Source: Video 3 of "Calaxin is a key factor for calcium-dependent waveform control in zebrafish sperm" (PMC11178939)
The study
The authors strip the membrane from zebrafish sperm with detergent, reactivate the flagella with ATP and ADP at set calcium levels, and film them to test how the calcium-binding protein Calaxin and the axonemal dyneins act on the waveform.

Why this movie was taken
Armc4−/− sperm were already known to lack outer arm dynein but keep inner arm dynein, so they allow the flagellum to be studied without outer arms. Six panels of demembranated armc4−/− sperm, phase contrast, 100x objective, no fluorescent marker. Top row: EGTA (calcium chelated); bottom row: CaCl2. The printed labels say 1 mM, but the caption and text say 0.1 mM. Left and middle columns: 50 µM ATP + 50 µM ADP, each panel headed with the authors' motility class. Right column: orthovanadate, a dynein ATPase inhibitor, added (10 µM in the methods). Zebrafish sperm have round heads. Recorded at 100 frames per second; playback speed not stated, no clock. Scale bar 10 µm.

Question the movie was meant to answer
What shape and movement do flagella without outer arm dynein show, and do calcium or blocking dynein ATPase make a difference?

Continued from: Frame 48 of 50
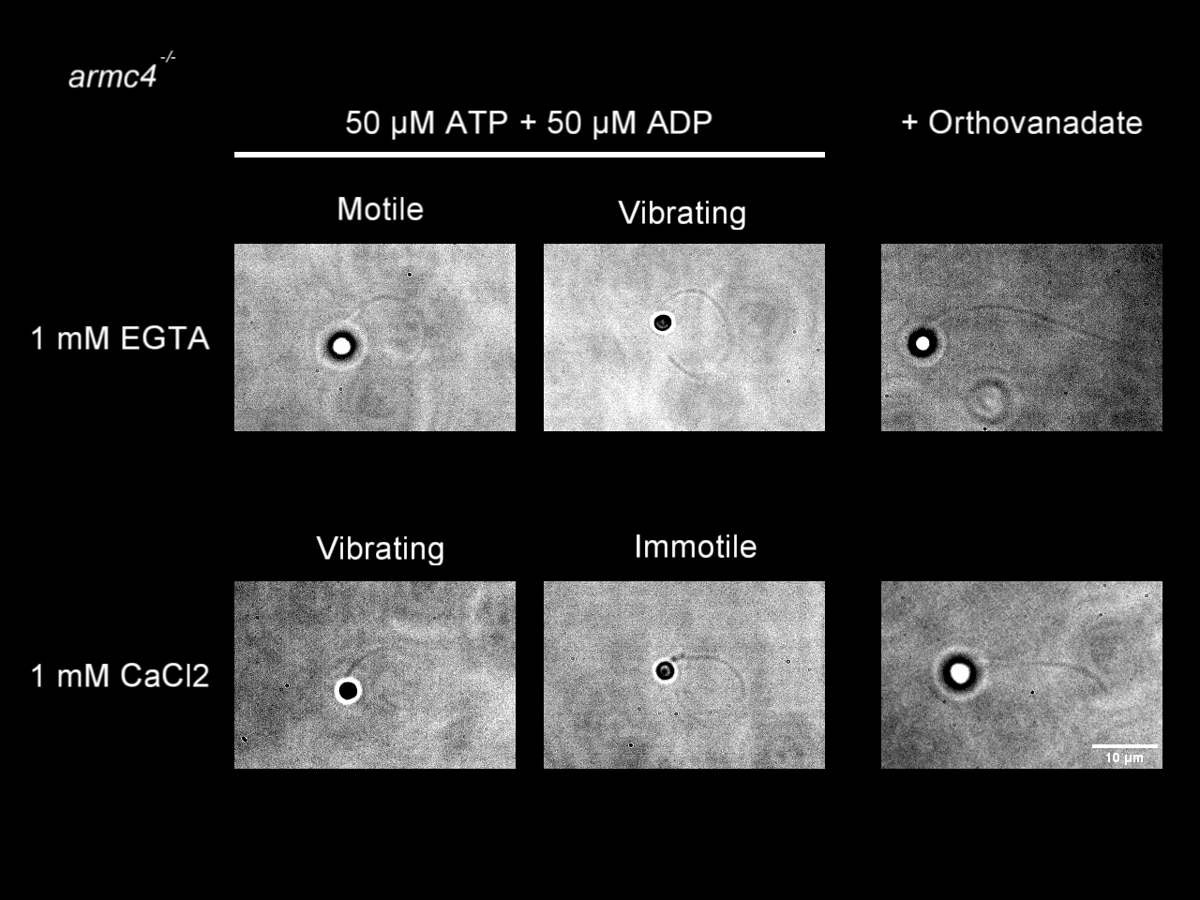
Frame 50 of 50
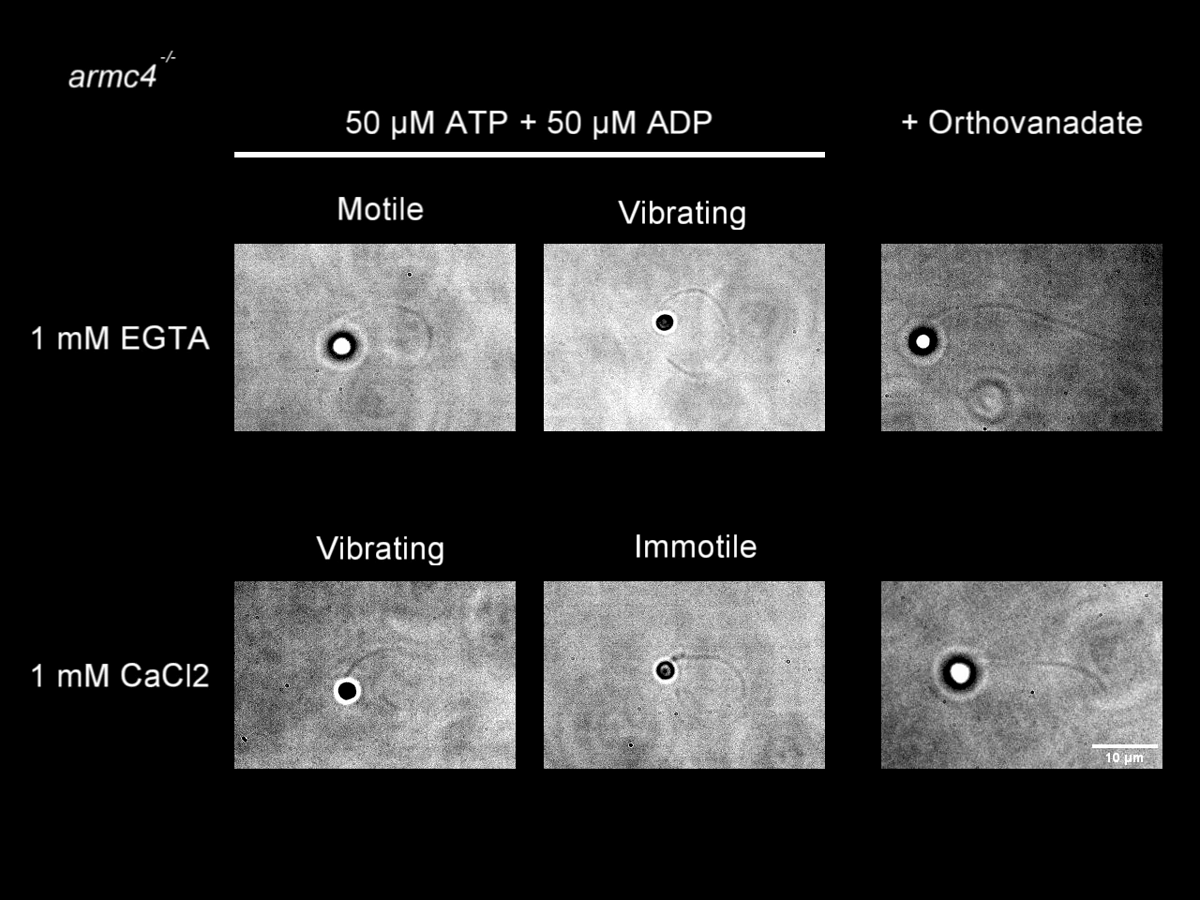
Inner arm dyneins in the motile EGTA sperm carry the latest bend outward: over two frames the rounded curl moves farther from the head, while the base of the axoneme already starts to swing back for the next bend. Active sliding is therefore handed from one stretch of axoneme to the next. Oscillation farther along the flagellum lags steadily behind the base over the whole movie, by most of a cycle across 16 µm, which means bends run tipward at roughly 160–170 µm/s. ADP may help: in other work it supports force from an isolated inner arm dynein, and bending of sea urchin sperm at very low ATP (PMC7606486). There is no ADP-free comparison here.

The other five flagella show no clear change in shape. The curled ones probably hold an unbalanced dynein pull, whereas vanadate is thought to leave dyneins bound only weakly to microtubules, letting the axoneme relax toward its gentler curve. Strong curvature occurs with or without calcium, so it needs neither calcium nor outer arms. Rhythmic beating appears only in one EGTA cell, which alone cannot prove that calcium suppresses it.

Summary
Without outer arms, these zebrafish sperm axonemes have inner arm dyneins to slide their doublets, and structural links turn that sliding into bends. In the motile EGTA sperm, a steep arch forms beside the head and travels outward as the base leans over toward the curl. The base then swings back to start the next one. Arches recur about every eleven frames (near frames 1, 11, 22, 34 and 45), roughly 9 Hz if all frames at 100 per second were kept; the movie then lasts about 0.5 s. Two bends of the same sense can be present at once (frames 18–20 and 41–43), and bends run tipward at roughly 160–170 µm/s. Curvature keeps one sense except perhaps briefly beside the head. This head is stuck, so thrust cannot be judged.

The vibrating EGTA, vibrating calcium and immotile calcium flagella are all nearly closed loops that keep their shape while the cells drift. Only the vibrating EGTA head clearly shakes more than the rest, about 0.2 µm per frame; the vibrating calcium head moves no more than a vanadate-treated one. Vanadate-treated flagella stay gently curved. Inner arms therefore probably hold the curl by unbalanced sliding, while rhythm needs additional switching.

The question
Partly answered. Shape is the clearer result: ATP/ADP-treated flagella curl strongly to one side with EGTA or calcium, with a radius of roughly 5–7 µm, and vanadate-treated flagella are much straighter in both (frames 1–50; radius about 25 µm in EGTA). This supports dynein ATPase activity as the source of the curl, though no single cell was filmed before and after vanadate. In the study's companion movie, wild-type and calaxin−/− sperm models in EGTA show alternating, S-shaped bends, but their nucleotide levels may differ. Swimming armc4−/− sperm have been reported to beat slowly with a mostly normal waveform (PMC10139691), so loss of outer arms alone may not explain the curl; the reactivation conditions may matter too.

For movement, one EGTA cell beats repeatedly (frames 1–50), while no travelling bend appears in the two calcium cells. That hints that calcium suppresses rhythm without outer arms, but another EGTA cell also fails to beat, so counts across many sperm are needed.

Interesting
1. The beat rides on a lasting curl. Averaged over time, the motile flagellum is an arc of about 7 µm radius, close to the stalled loops, with evenly timed oscillation added to it. In *Chlamydomonas* axonemes the beat is likewise a wave on a static curvature (PMC4924999). The motors may thus set curl and rhythm separately. Confidence is good for this one cell. Trace curvature at higher frame rates in many cells, varying ATP and calcium, to see whether curl and rhythm change independently.

2. Two EGTA sperm in the same bath behave differently: one beats, the other holds its loop. The axoneme may sit near an oscillation threshold, preparation damage may differ, or a fixed head may itself favour beating, since the beating cell is the only one firmly stuck. The contrast is clear, its cause is not. Vary ATP and ADP on individual sperm, stuck and free, and look for switching between states.

3. Both vanadate-treated flagella keep a gentle curve; the calcium one is nearly straight until a bend near its visible end. The curve could be built into the axoneme, or reflect incomplete inhibition or surface contact. It is clear in two cells; its origin is uncertain. Raise the vanadate dose, compare ATP-free axonemes, and wash vanadate out to see whether the curl returns.

